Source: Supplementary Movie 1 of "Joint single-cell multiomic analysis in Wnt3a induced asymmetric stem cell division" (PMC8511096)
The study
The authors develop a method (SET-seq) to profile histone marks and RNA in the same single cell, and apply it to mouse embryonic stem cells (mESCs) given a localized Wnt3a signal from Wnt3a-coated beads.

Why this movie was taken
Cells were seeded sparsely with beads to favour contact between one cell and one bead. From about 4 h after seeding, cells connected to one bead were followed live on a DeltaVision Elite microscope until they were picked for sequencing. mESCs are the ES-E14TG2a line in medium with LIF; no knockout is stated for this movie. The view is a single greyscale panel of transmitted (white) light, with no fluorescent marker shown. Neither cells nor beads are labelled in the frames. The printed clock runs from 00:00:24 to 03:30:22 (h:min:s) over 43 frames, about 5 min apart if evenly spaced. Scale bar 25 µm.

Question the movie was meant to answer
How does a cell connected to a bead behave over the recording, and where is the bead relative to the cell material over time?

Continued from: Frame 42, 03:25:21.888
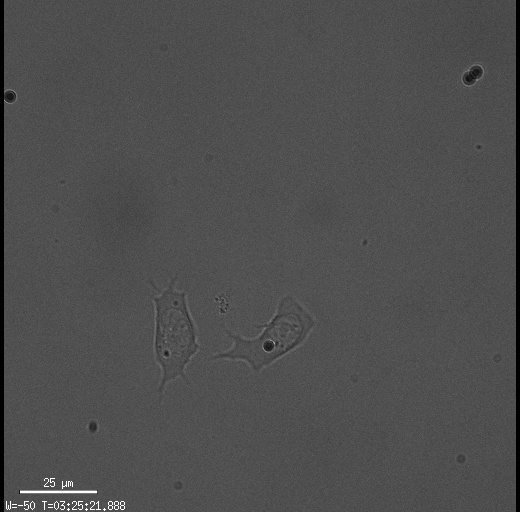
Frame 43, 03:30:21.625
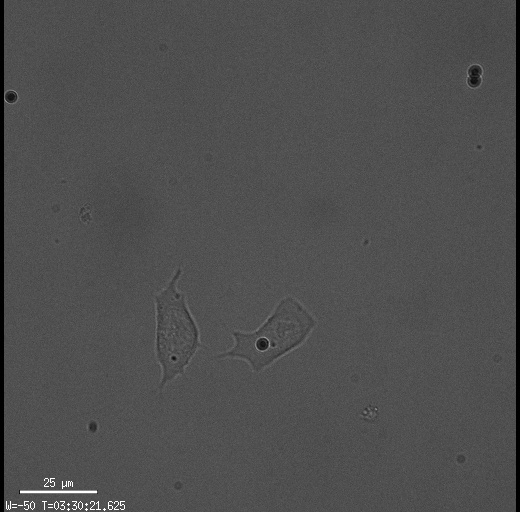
The bead-holding daughter is consolidating its sister-facing front, but the approach has stalled. Its prong withdrew about 2.5 µm, its corner spike and the fine spikes on the adjoining edge disappeared, and the gap reopened to roughly 5 µm without contact. Tips that failed to adhere were probably pulled back by actomyosin, while adhesions at the remaining corners hold the sheet.

The bead moved another 2 µm into the base of this front, with a granule still alongside, and now seems slightly separated from the blurred nucleus. Local cytoplasmic or cortical transport could move both. The bead-free daughter's dark granule shifted about 3 µm, so movements this size need no bead. That cell replaced two apical spikes with one arm about 9 µm long and lost a basal fork. The clump between the sisters has gone, supporting drifting debris.

As the recording ends, one daughter has visibly kept the bead since division, while its position within her kept changing. Unequal Wnt3a exposure is therefore plausible, but uptake, signalling and fate remain unresolved.

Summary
Wnt3a fixed to a bead can signal only where the bead meets a cell, so division decides which daughter inherits that source. One rounded mouse embryonic stem cell holds a probable bead from the start (00:00). The bead swings one way around the cell's centre by about 25° every five minutes until 00:20, then jumps back about 65° and changes height, probably because the weakly attached cell rolls. Between 00:30 and 00:35 the cell divides into two similar-sized daughters, so its roundness was at least partly mitotic. One daughter keeps the bead.

Both daughters spread by 00:50, probably through renewed integrin adhesion and actin growth. A strand joins them near 01:00 and is gone by 01:05, as their centres jump from about 28 to 37 µm apart. This could be abscission, but naive mESCs average about 8 h for it (PMC7594744), so a tether broken by traction is at least as likely. They then cycle protrusions around nearly stationary bodies, 37–40 µm apart, while the bead stays mostly beside the nucleus. From about 03:00 the bead-holding daughter spreads toward her sister, and the bead ends in the base of that front at 03:30. No contact is seen, and signalling and fate are not reported.

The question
The movie answers this partly. It clearly shows the cell keeping its bead, dividing by 00:35, and passing it to one daughter, who still has it at 03:30. In the rounded cell the bead lies at about half the cell radius until 00:20 and about 0.7 of it at 00:25–00:30; other mESCs settle Wnt3a beads near half the radius and inert ones farther out (PMC8177892). It is then on one daughter's flank, skewed toward her sister (00:35). It sits in a trailing lobe at 00:55, within the cell outline by 01:10, beside the nucleus from about 01:20, and in the sister-facing front at 03:30. One focal plane cannot show whether it is on the membrane or inside. One cell with no uncoated-bead control cannot link any behaviour to Wnt3a.

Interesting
First, at 00:35 the bead lies about 50–60° from the sister direction, not at the far pole, and at 00:30 its bearing was nearly perpendicular to the axis the daughters then took. Other mESCs tend to orient the spindle toward Wnt3a beads (PMC8177892). Here it may not have aligned, or rolling may have hidden alignment. Confidence in the angle is moderate, in its meaning low. Imaging tubulin and DNA in 3D every 30 seconds, with active and inactivated Wnt3a beads, would test this.

Second, the bead travels about 13 µm between 00:55 and 01:10, then lingers near the nucleus with reversible focus changes, briefly overlapping the nuclear outline at 01:40. This could be uptake and dynein transport, or carriage on the surface. The movement is clear, the mechanism open. Antibody access to the bead without permeabilisation, z-stacks, and actin or dynein inhibition would separate them.

Third, the bead-holding daughter puts out a lobe at 00:40 while her sister stays round. This could reflect unequal cortical relaxation or adhesion, perhaps bead-related. The timing difference is clear, but one pair could differ by chance. Many divisions with active, inactive or no beads would test it.

